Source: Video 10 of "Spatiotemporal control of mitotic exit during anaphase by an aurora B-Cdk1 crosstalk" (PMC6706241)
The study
The authors film dividing Drosophila, mouse and human cells and use drugs, RNAi and mutants to ask how the kinases Cdk1 and Aurora B, and breakdown of Cyclin B1, bear on anaphase and mitotic exit.

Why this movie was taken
It is one of a set of drug-addition experiments. A human U2OS cell stably expresses H2B-GFP (chromatin, shown in magenta) and mCherry-α-tubulin (microtubules, shown in green). The proteasome inhibitor MG132 (20 µM) was added at anaphase onset according to the caption (the methods say at or 1–2 min before it). The Cdk1 inhibitor RO3306 (10 µM) was added 90 min after anaphase onset; no label marking the addition is seen in the two frames checked. Spinning-disc confocal, single panel. The printed clock is h:min and runs from 00:00 to 02:04, about 1 min per distinct frame; whether 00:00 is exactly anaphase onset is not stated for this movie. No scale is given.

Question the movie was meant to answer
What do the chromosomes and microtubules do after the proteasome inhibitor is added at anaphase onset, and what, if anything, changes after Cdk1 is inhibited?

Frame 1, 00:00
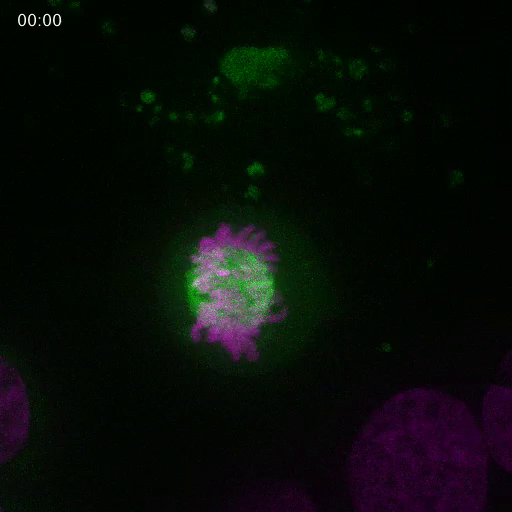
A human U2OS cell is in mitosis, its chromosomes condensed and held by a spindle. H2B-GFP reports the chromatin and mCherry-α-tubulin the microtubules. Normally, once every kinetochore is attached, the APC/C tags securin and Cyclin B1 for destruction by the proteasome. Securin loss frees separase to cut cohesin, so sister chromatids part. Cyclin B1 loss lowers Cdk1 activity, letting phosphatases reverse mitotic phosphorylation so that the spindle elongates and reorganises, chromatin decondenses, nuclei re-form and the cell divides. MG132 given around anaphase onset should preserve whatever Cyclin B1 remains after cohesin cleavage has begun, separating these two outcomes. RO3306 then asks whether residual Cdk1 activity is what holds the cell back, although neither Cyclin B1 nor Cdk1 activity is reported directly here.

The cell is still fully mitotic: chromosome arms stand out as distinct fingers around a compact, dense spindle, whereas neighbouring interphase nuclei have smooth, diffuse chromatin. The chromosomes overlap the spindle in one broad mass, with arms splaying beyond its sides, probably because the plate is tilted toward us. I see no clear gap between two sister sets, so this fits late metaphase or the very start of anaphase, and the tilt could hide a small separation. No furrow or midzone bundle is evident.

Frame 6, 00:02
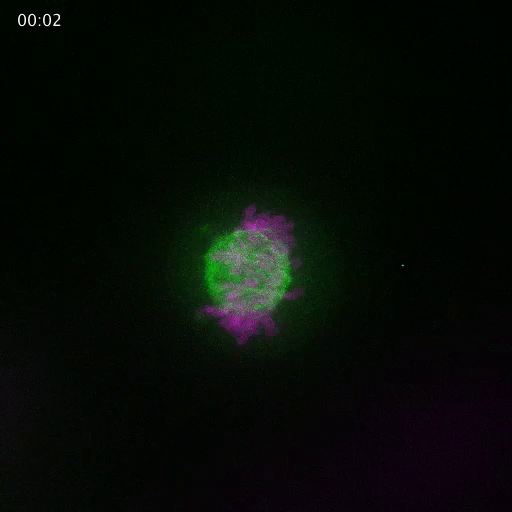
The cell is still in mitosis, and I can't identify sister separation in these two minutes. The chromosomes stay condensed, with individual arms projecting past the spindle, and H2B still overlaps much of the tubulin-rich spindle without an open gap between two sister sets. The spindle stays compact, with no sign of elongation, midzone bundling or furrowing. In human cells, separating sisters typically move a micrometre or more per minute, so a side-on anaphase should soon show a gap. Either the sisters have not yet parted, or they are parting largely along our line of sight.

The spindle now looks rounder and chromatin is gathered more at two opposite edges, but the neighbouring nuclei vanish at the same moment, so the focal plane has probably shifted and this may be a different slice of a tilted spindle rather than chromosome movement. Nothing here can yet be credited to MG132: high Cdk1 activity is expected at this stage even without it.

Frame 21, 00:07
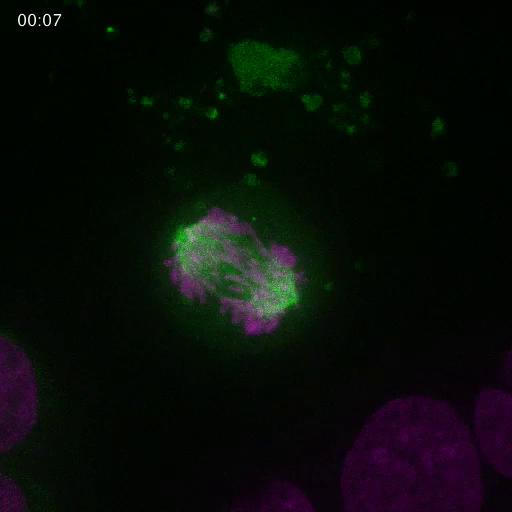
Sister chromatids are now parting, so separase has very probably cut the cohesin holding them, and enough securin must have been destroyed before MG132 could prevent it. The plate is still one mass across the spindle at 00:05. It loosens along the pole-to-pole axis by 00:06, and by 00:07 two chromosome sets flank a thinner central region. Chromatin strands still span it among the microtubules, probably trailing arms or incompletely resolved sisters.

Each set surrounds the microtubules near its pole, as expected when shortening kinetochore fibres pull it poleward. The spindle is also longer, consistent with anaphase B sliding, though changing focus or tilt could add to this. Chromosomes remain condensed and no furrow is visible, but that is normal so early and does not yet show retained Cdk1 activity.

The two chromatin masses at 00:02 now look like opposite ends of the metaphase plate, and visible separation begins about 5–6 min after clock zero.

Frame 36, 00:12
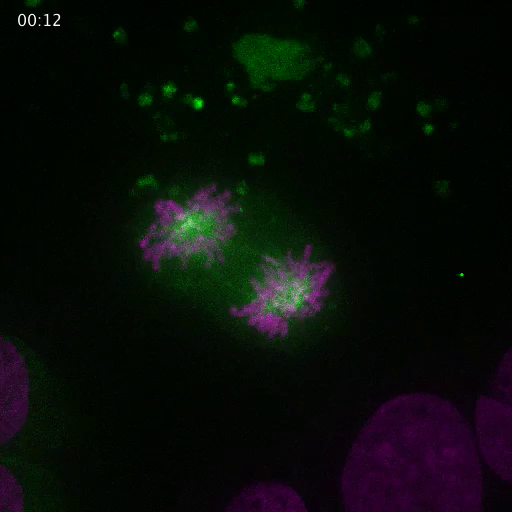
The sister chromatids finish disengaging: strands spanning the centre at 00:08 pull back toward their own sets, leaving an open gap by about 00:10. They were therefore mostly trailing arms, not lasting bridges. Both arms of anaphase contribute. The distance between the sets grows about 1.7-fold from 00:07 to 00:12, while the two tubulin-dense centres also move apart by roughly 12–26%, so chromosomes close in on their poles as the spindle lengthens. Tilt limits both figures.

By 00:12 each set has become a rosette, with condensed arms radiating around a microtubule focus, probably a pole seen within or through the chromosomes. In untreated human cells five or six minutes into anaphase, chromosomes usually pack into compact plates, midzone microtubules bundle and a furrow begins. Here arms stay individual, tubulin between the sets is faint and diffuse, and no furrow is evident. Retained Cdk1 activity could explain this by restraining PRC1-dependent midzone assembly and sustaining chromokinesin-driven outward pushing on arms. The midzone part is provisional: in the study's MG132-only U2OS cell, a dense midzone bundle forms within minutes of separation, so the drug alone need not prevent one.

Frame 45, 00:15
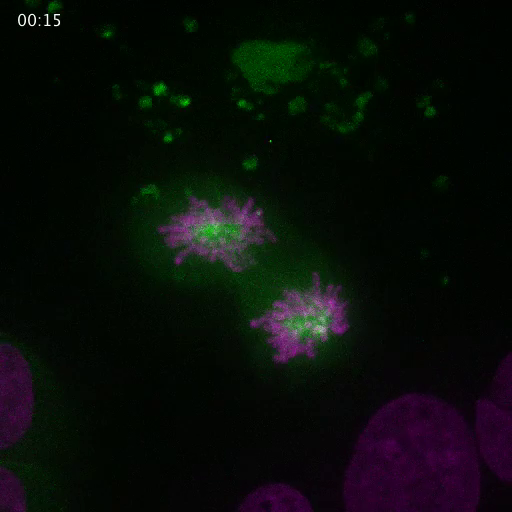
The cell begins to constrict between its two sister sets while the chromosomes stay mitotic. The tubulin-containing cytoplasm between the sets becomes narrower than the cytoplasm on either side from 00:13–00:14, about seven minutes after visible separation, and by 00:15 it is nearly 30% narrower than at 00:12. A one-sided cleft indents the outline, so this is probably an early furrow, although the membrane itself is unlabelled. Cyclin B1 destruction had probably lowered Cdk1 activity somewhat before MG132 acted, perhaps enough for cortical contraction.

Separation has slowed: the sets move only about 7% farther apart in this view, while swinging by roughly ten degrees about each other. Cortical dynein pulling on astral microtubules could rotate the spindle like this, although the cell shifting or tilting would look similar.

H2B still resolves individual condensed arms radiating around the tubulin-rich centres. Untreated human sets would usually be compact and rounding into nuclei soon. This strengthens the case that preserved Cyclin B1–Cdk1 is holding back chromatin's exit after cohesin loss, though neither is measured. Tubulin between the sets is still mostly diffuse. The upper tubulin centre broadens into a bar, perhaps a different slice through the pole.

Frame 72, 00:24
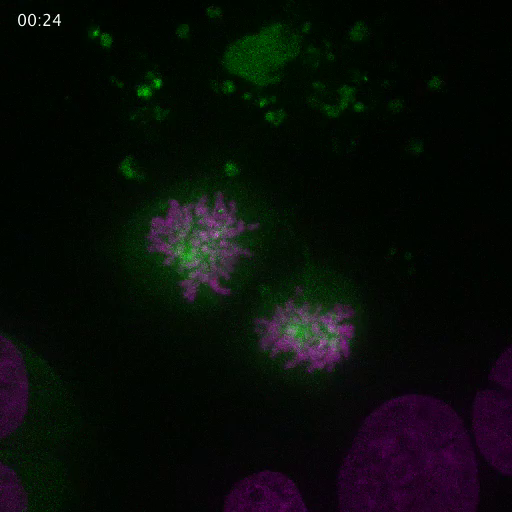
The furrow deepens while the chromosomes stay mitotic, so part of the exit programme is running without the rest. The cytoplasm between the sets shrinks, mainly from one side, to less than half its 00:12 width by 00:18. Microtubules link the two sets from 00:16, and by 00:19–00:21 they are gathered into a thin bundle that bends sharply where the cleft presses against it. This looks like a weak, compressed midzone. The bundle then frays and fades until it is barely detectable by 00:24. It may have come apart or left focus, so its loss doesn't show abscission, and the membrane is unlabelled.

H2B still resolves condensed arms in both sets, with no sign of nuclear re-formation some 17 minutes after separation. Cyclin B1 destruction normally starts in metaphase, so Cdk1 activity may have fallen enough for some cortical contraction and midzone bundling but not for decondensation.

The lower set's single tubulin focus resolves into two from 00:23, perhaps the start of pole splitting. The upper set has become a rounder rosette with tubulin foci among its arms, probably because its pole has turned toward us.

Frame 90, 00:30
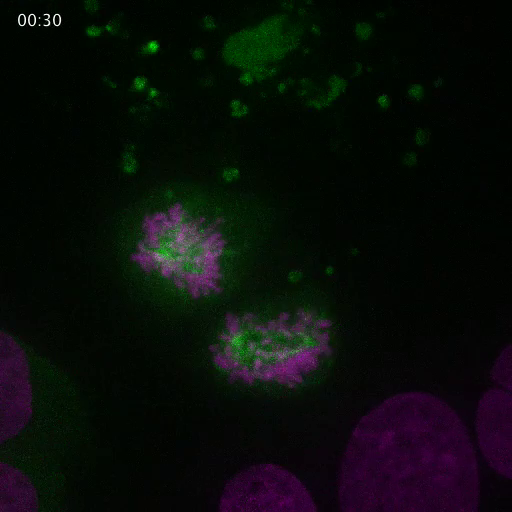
Each sister set is still in a mitotic state, and the lower one is now rebuilding its microtubules into something like a spindle. Its two tubulin foci move steadily apart from 00:24, and by 00:30 they lie at opposite ends of the set, about twice as far apart as at the start. Fibres run between them, and condensed chromosomes are displaced around the outside. The chromosome set lengthens with them, by about a fifth.

Each daughter normally inherits one centrosome with two centrioles. In human cells separase cuts pericentrin that Plk1 has phosphorylated, letting the two centrioles separate at mitotic exit (PMC4682042). With Cdk1 activity retained, those centrioles could act as separate mitotic poles, pushed apart by Eg5. The steady growth in spacing favours this over a turning array that exposes poles already apart, but centrosomes are unlabelled. The chromatids also lack sisters, so normal biorientation is impossible.

The upper set keeps one dominant focus, with a weaker second patch by 00:30. Its earlier bar and multiple foci may therefore have been early pole splitting. Arms remain condensed about 23 minutes after separation, so furrowing has not led to nuclear re-formation.

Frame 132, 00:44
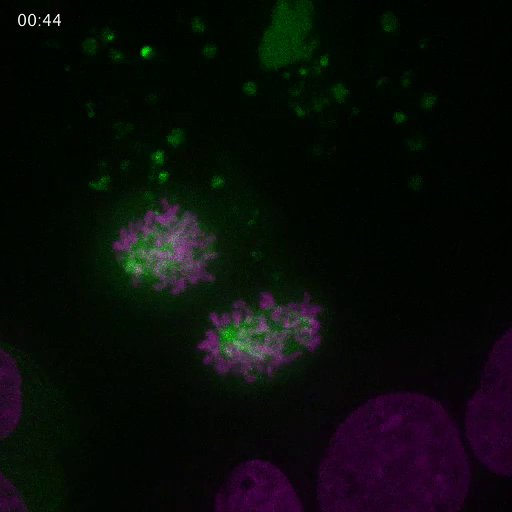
Both sister sets are holding in a mitotic state rather than drifting out of it: about 37 minutes after separation, H2B still resolves condensed arms, and neither set packs down or forms a smooth nucleus. The arms look somewhat blunter by 00:44, perhaps because condensin keeps shortening chromosomes during prolonged mitosis, though focus could contribute.

The microtubules remain active. In the lower set the two foci persist with nearly constant spacing, which favours a sustained bipolar array over a passing view. The dense chromatin along one flank breaks up after 00:37, and by 00:44 chromosomes lie among the fibres between the foci without forming a plate. Single chromatids lack a sister to resist pulling, so attachments are probably unstable and repeatedly corrected by Aurora B.

The upper set hasn't become clearly bipolar. Its main focus sits toward one edge with most chromosomes to one side, resembling a monopolar array, while arms briefly protrude and retract. This weakens the suggestion that its poles were splitting.

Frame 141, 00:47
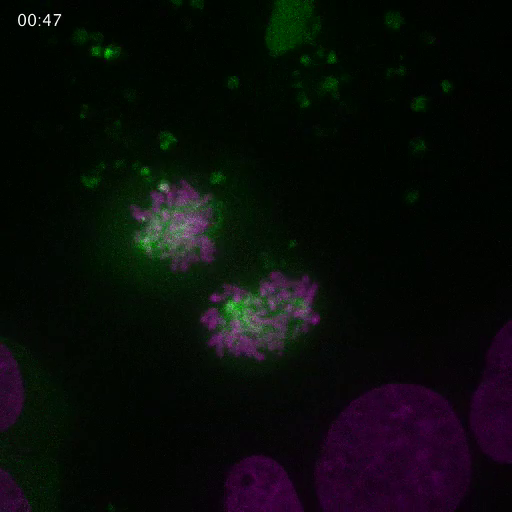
Both daughter sets are still held in mitosis about 40 minutes after sister separation, while their microtubules keep shuffling the chromosomes. H2B still shows blunt, condensed arms with no smooth nuclear outline.

In the lower set, the two tubulin foci and the fibres between them persist, but the stronger focus becomes more exposed at one edge as chromosomes gather away from it, still without forming a plate. This fits single chromatids making and losing attachments to either pole, with chromokinesins probably pushing their arms outward.

The upper set still has one dominant focus near its edge. Fibres curve from it into the chromatin at 00:46, with most chromosomes on the far side, supporting the monopole-like reading. Its outline is narrower by 00:47, but the set is also drifting and probably tilting, so this is not evidence of packing into a nucleus. The new speck at its edge is bright in both channels, so it may be a vesicle rather than a second pole.

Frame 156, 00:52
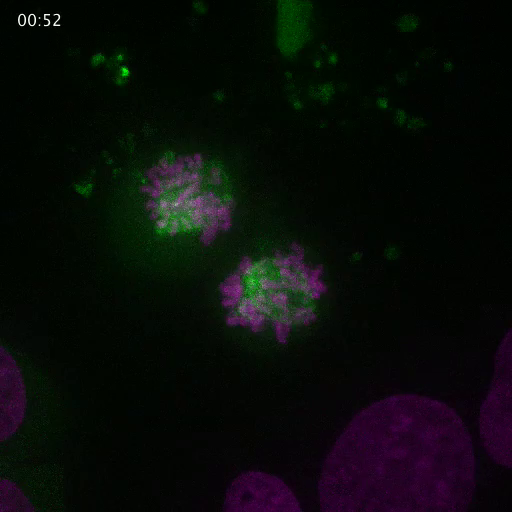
Both daughter sets remain arrested about 45 minutes after sister separation, with separate, stubby arms still visible by H2B and no smooth nuclear outline. RO3306 isn't due yet, so this continues the MG132-only state, which probably depends on retained Cyclin B1–Cdk1.

The lower set turns from an oblong array into a rounder rosette, mostly after 00:50. Its stronger tubulin focus broadens, while chromosomes ring the microtubules and several lie behind that focus. The second focus is harder to distinguish by 00:52. The poles may have moved closer together, or their axis may have tilted toward us, so the bipolar array now looks less stable than I suggested at 00:44. Outward-pointing arms fit continued chromokinesin pushing, and single chromatids still form no plate.

The upper set keeps its main focus at one edge, with chromosomes mostly beyond it, still resembling a monopolar array. Its outline widens again, confirming that the narrowing at 00:47 was not nuclear packing.

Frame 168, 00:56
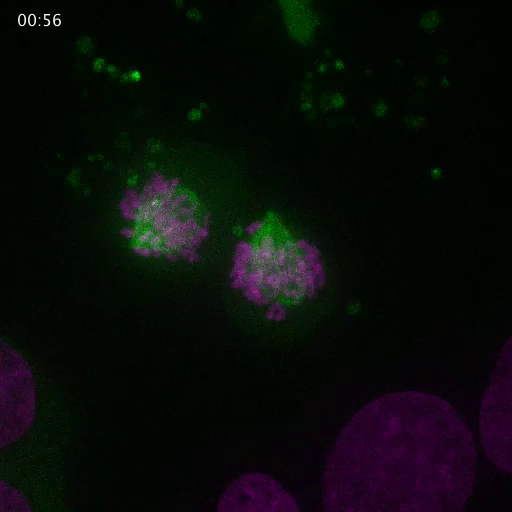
Both daughters are still swinging their spindles around inside rounded, mitotic cells, as expected if retained Cdk1 activity keeps microtubules dynamic and the chromosomes condensed. In the lower daughter, the main tubulin focus lies within the chromosome ring until 00:54. It then emerges at one edge by 00:55, and by 00:56 it forms a sharp cone, with microtubules converging on a pole and most chromosomes beyond its base. A weaker tubulin patch sits at the opposite edge, with a chromosome just outside it. Such fast remodelling is more likely a rotation of an existing array into side view than assembly of a new pole, so tilt probably explains the apparent loss of bipolarity at 00:52.

The upper set shifts within its faint tubulin-containing cytoplasm while neighbouring nuclei stay nearly still, perhaps pulled by cortical dynein, although cell rounding or rolling is possible. Its main focus stays at one edge, but tubulin along the far side leaves a second pole possible. Neither set decondenses.

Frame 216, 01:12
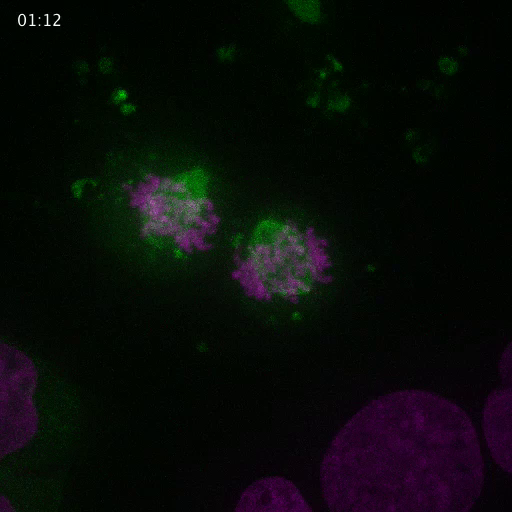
Both daughters remain mitotic about 65 minutes after sister separation, and the upper one swings its main microtubule pole almost around its chromosomes. By 01:04 its chromosomes form a loose band with tubulin on both flanks. A dense, fibrous focus then stands out at one side by 01:06, passes along the lower edge at 01:08–01:09 and reaches nearly the opposite side by 01:11–01:12, sweeping about 240 degrees in eight minutes and up to 60 degrees in one. Since the focus is seen at each intermediate position, this is one pole travelling round, not a second pole coming into view. Cortical dynein pulling on its astral microtubules is a likely motor, though the whole cell could be turning.

For most of the swing, tubulin opposite the focus is no brighter than at its sides, and chromosomes fan out beyond it, so the array again resembles a monopole. Faint tubulin on the far side by 01:12 leaves a weak second pole possible.

The lower daughter keeps its cone-shaped pole, with weaker tubulin opposite, so its array is stable and probably bipolar. Its chromosomes gather mainly beyond and beside that pole. Single chromatids could form a loose band if kinetochores attach merotelically to both poles, or if chromokinesins push their arms outward; kinetochores aren't visible here. Stubby condensed arms persist without nuclear re-formation, still before RO3306 is due.

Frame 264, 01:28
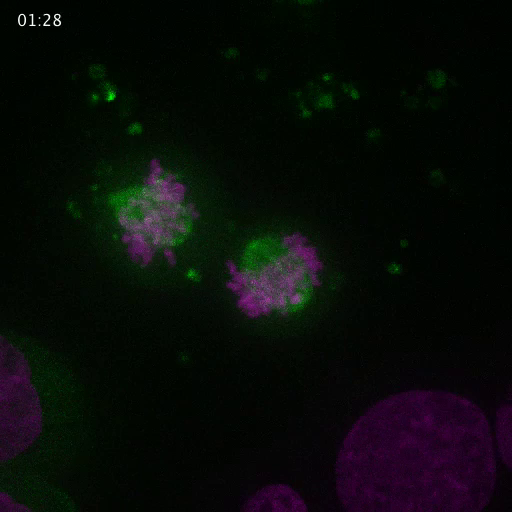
Both daughters hold their mitotic state about 80 minutes after sister separation, and each now arranges its single chromatids in a loose, metaphase-like band between two microtubule masses. In the upper daughter, the pole-like focus gives way to a broad rosette of radiating arms by 01:17–01:20. A focus then emerges on another side from 01:22, and by 01:25–01:28 a chromosome band lies between it and weaker tubulin on the far flank. That sequence fits a spindle tipping through an end-on view. A second tubulin mass makes bipolarity more likely than the one-sided array of 01:07–01:11 did, though the far side is still much the weaker. The lower daughter passes through a similar ring at 01:20, then shows a broad tubulin mass on one side, a weaker one opposite and chromosomes between them.

Chromatids without sisters can therefore collect into a loose plate. Merotelic attachments could balance pulling without a sister, helped by chromokinesin pushing, though kinetochores are unlabelled. Arms remain condensed and no nuclei re-form, so MG132 alone has not given way to slow exit. This is the baseline for RO3306, due around 01:30–01:36 depending on true anaphase onset.

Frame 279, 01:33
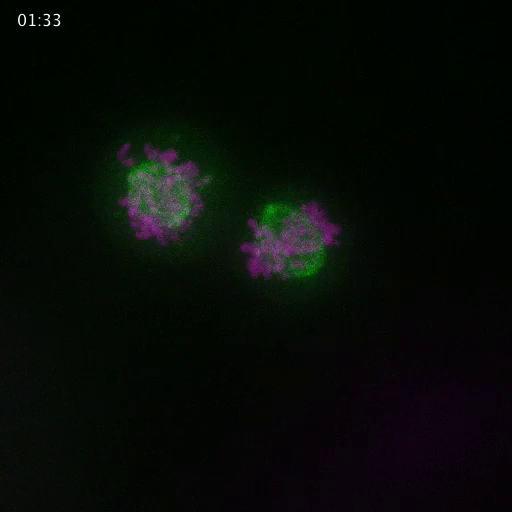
Both daughters are still arrested in mitosis about 86 minutes after sister separation, with no clear response to RO3306 yet. The lower daughter keeps tubulin masses on both sides of its chromosome band throughout, as expected of a spindle that remains bipolar. The upper daughter shows the same arrangement most clearly at 01:30, which strengthens the bipolar reading. It then becomes a rosette by 01:32–01:33, with condensed arms and a few outlying chromosomes around a mesh of microtubules.

The neighbouring interphase nuclei fade at 01:32 and are gone by 01:33, while both daughters remain visible and shift together. The focal plane has probably moved upward through these taller, rounded cells, so the rosette may be a different slice rather than spindle collapse. Adding RO3306 is a likely cause: the only other such disturbance so far came at 00:02, ninety minutes earlier, close to the planned interval between the two drugs. That would put MG132 about four minutes before visible sister separation and RO3306 near 01:32, although neither addition is labelled. If Cdk1 has just been inhibited, phosphatases would still need time to reverse its phosphorylations. H2B shows stubby, separate arms and no smooth nuclear outline, so exit is not yet visible.

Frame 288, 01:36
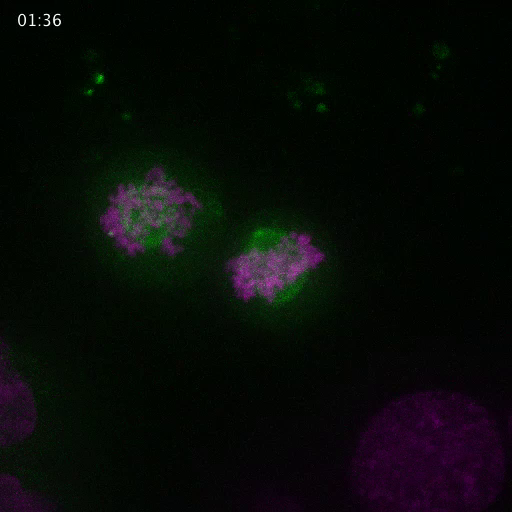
Both daughters are still mitotic, but the lower one may be showing the first hint of change. Its chromosomes draw from a ragged band with splayed arms into a tighter, more even bar by 01:35–01:36, and the tubulin masses on either side shrink, the lower one to a thin crescent. Falling Cdk1 activity could do this by weakening chromokinesin pushing on the arms and letting the spindle shorten. However, the neighbouring nuclei return at 01:35–01:36, so the focal plane has moved back down and this may simply be a different slice through the same bipolar spindle.

The upper daughter argues for caution: it stays an open rosette of separate, stubby arms, though the microtubule mesh within it looks fainter against the cytoplasmic haze. H2B shows no smooth nuclear outline in either cell. The focus disturbance from about 01:32 fits RO3306 being added around now, so phosphatases may have had only minutes to act.

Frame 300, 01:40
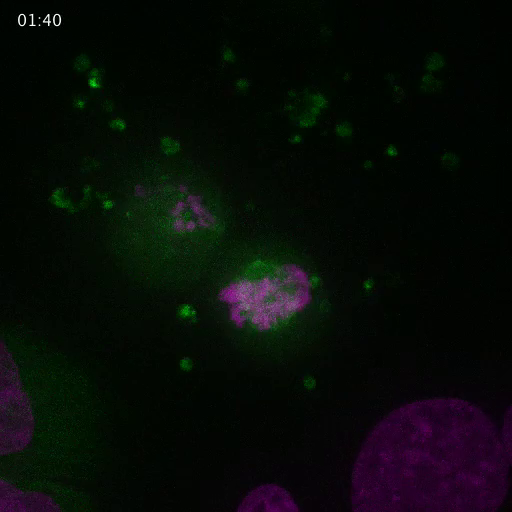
The lower daughter is drawing its chromosomes together, probably the first real response to RO3306, while its spindle begins to lose its poles. By 01:37–01:38 the neighbouring nuclei show the focal plane is back at its earlier level, yet the set still lacks the splayed arms it had at 01:28–01:31, and its H2B signal is about a fifth brighter. The bar broadens slightly at 01:37 but keeps its tighter outline, so a different slice is not enough to explain it. Weaker chromokinesin pushing could do this. So could Ki-67, whose brush-like coat holds mitotic chromosomes apart and then collapses to cluster them when Cdk1 is inhibited (PMC8786303). The chromosomes are gathering, not decondensing: the edge stays lumpy, with no smooth nuclear outline.

The tubulin crescent on one side fades by 01:38–01:39 and the opposite mass dims a little, but tubulin among the chromosomes does not fall. The array is therefore remodelling from its poles rather than coming apart.

The upper daughter's chromosomes thin out to a small ring with a few outliers by 01:40. The adherent neighbours sharpen over the same minutes, so the plane probably now cuts the bottom of this set; chromatin is not being lost. The same drift could explain some of the polar dimming, so exit is still unproven.

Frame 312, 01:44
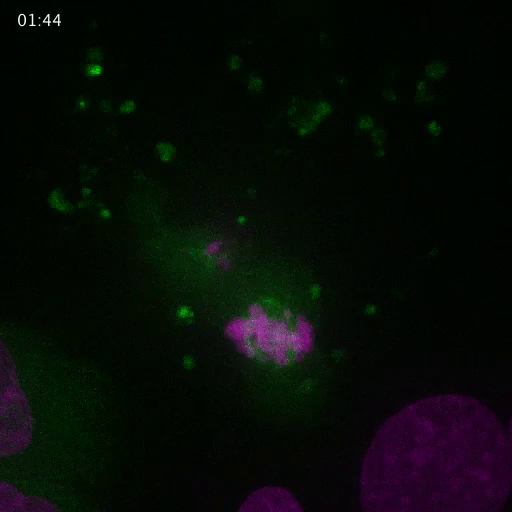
The daughters are now changing shape while the lower spindle reorganises, the clearest candidate so far for a response to RO3306, although their chromatin has not left mitosis. The upper daughter's round tubulin haze draws out into a tapered body by 01:43–01:44, and the lower daughter's haze lengthens on the side away from it. Both chromosome sets shift the same way while neighbouring nuclei barely move and stay sharp, so refocusing alone does not explain this. Falling Cdk1 activity could change the tension or adhesion of the rounded cortex; contraction, spreading and rolling are all possible. The haze between the daughters becomes more continuous, though without a membrane marker I can't call that furrow regression.

In the lower daughter the polar tubulin caps stay weak, but microtubules remain among the chromosomes and line up more nearly parallel by 01:43–01:44, running across the chromosome band. The spindle is thus being remodelled rather than simply lost, perhaps as crosslinkers such as PRC1 gain access to antiparallel fibres. The chromatin remains a crowded, lobed mass with no smooth nuclear outline. The upper set shrinks to a small piece by 01:42, with faint microtubules beside it; most of that set is probably out of plane.

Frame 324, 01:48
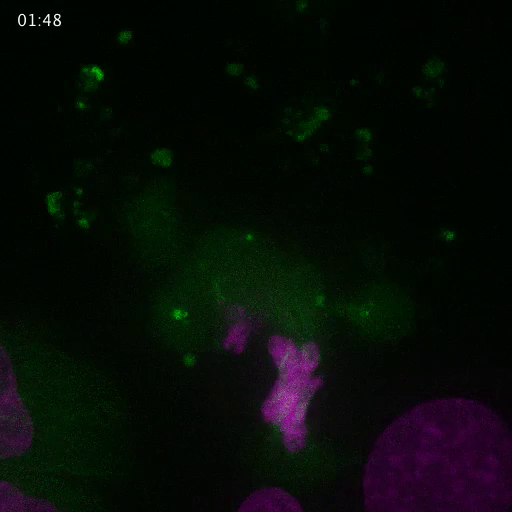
The daughters are now deforming vigorously while the lower one carries out something like a second anaphase on single chromatids. At 01:44 its chromosome band still lay across the fibres. By 01:48 the chromatin is a long, waisted mass along them, having spread to nearly twice its former extent in the fibre direction. Inside it the microtubules thin out overall but gather into discrete, roughly parallel bundles, clear from 01:46. In untreated human cells EG5 and PRC1-bound KIF4A slide antiparallel microtubules apart to elongate the anaphase spindle (PMC8098747). Releasing these bundlers from Cdk1 would fit the stretching, although the band also turns and the cortex may squeeze it.

The cytoplasmic tubulin haze gathers into one large body with rounded lobes, including one that appears beside the lower daughter between 01:47 and 01:48, like large blebs. Neighbouring nuclei stay put, so this is not refocusing. Falling Cdk1 activity can let Ect2 bind its central-spindle partner and drive RhoA and actomyosin, so contraction is the likelier reading of the shape change begun at 01:43.

The upper set's visible piece fades around 01:46, and chromatin reappears nearer the lower set by 01:47–01:48, either moved or newly in plane. Its edges are blunt and lobed, but neither set has a nuclear outline, so contraction and stretching precede visible decondensation.

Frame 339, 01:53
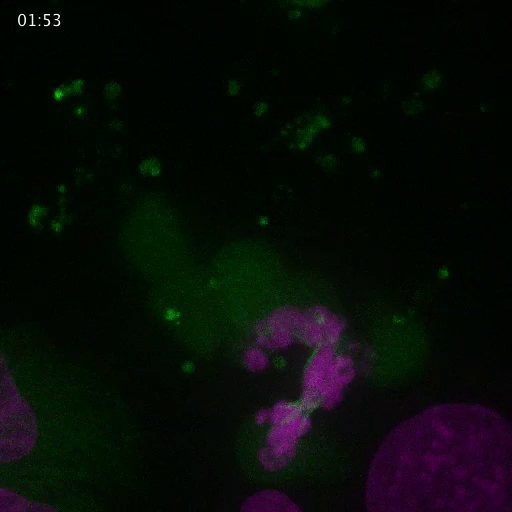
The lower daughter is now leaving mitosis in a distorted way: its chromatin is being pinched into parts as it starts to lose its mitotic form. The waist in its elongated chromosome mass narrows from 01:49 to 01:53, with tubulin concentrated into thin bundles that converge through the constriction. Cdk1 loss normally allows PRC1 to bundle midzone microtubules and Aurora B to move there and promote RhoA-driven furrowing, so a late furrow is probably closing on unsegregated single chromatids. The membrane is unlabelled, so spindle stretching may contribute.

H2B edges have become rounded lobes instead of separate arms, the signal per area starts to fall, and an isolated chromatin piece is nearly spherical from 01:50, like a forming micronucleus. This is the first plausible decondensation response to RO3306, some 20 minutes after it was probably added, though no nuclear envelope is labelled. More chromatin sharpens into an arc adjoining this set, probably the upper daughter's set entering the plane. The lobe that bulged out at 01:48 persists as a rounded cytoplasmic body beside the chromatin instead of retracting as a bleb would.

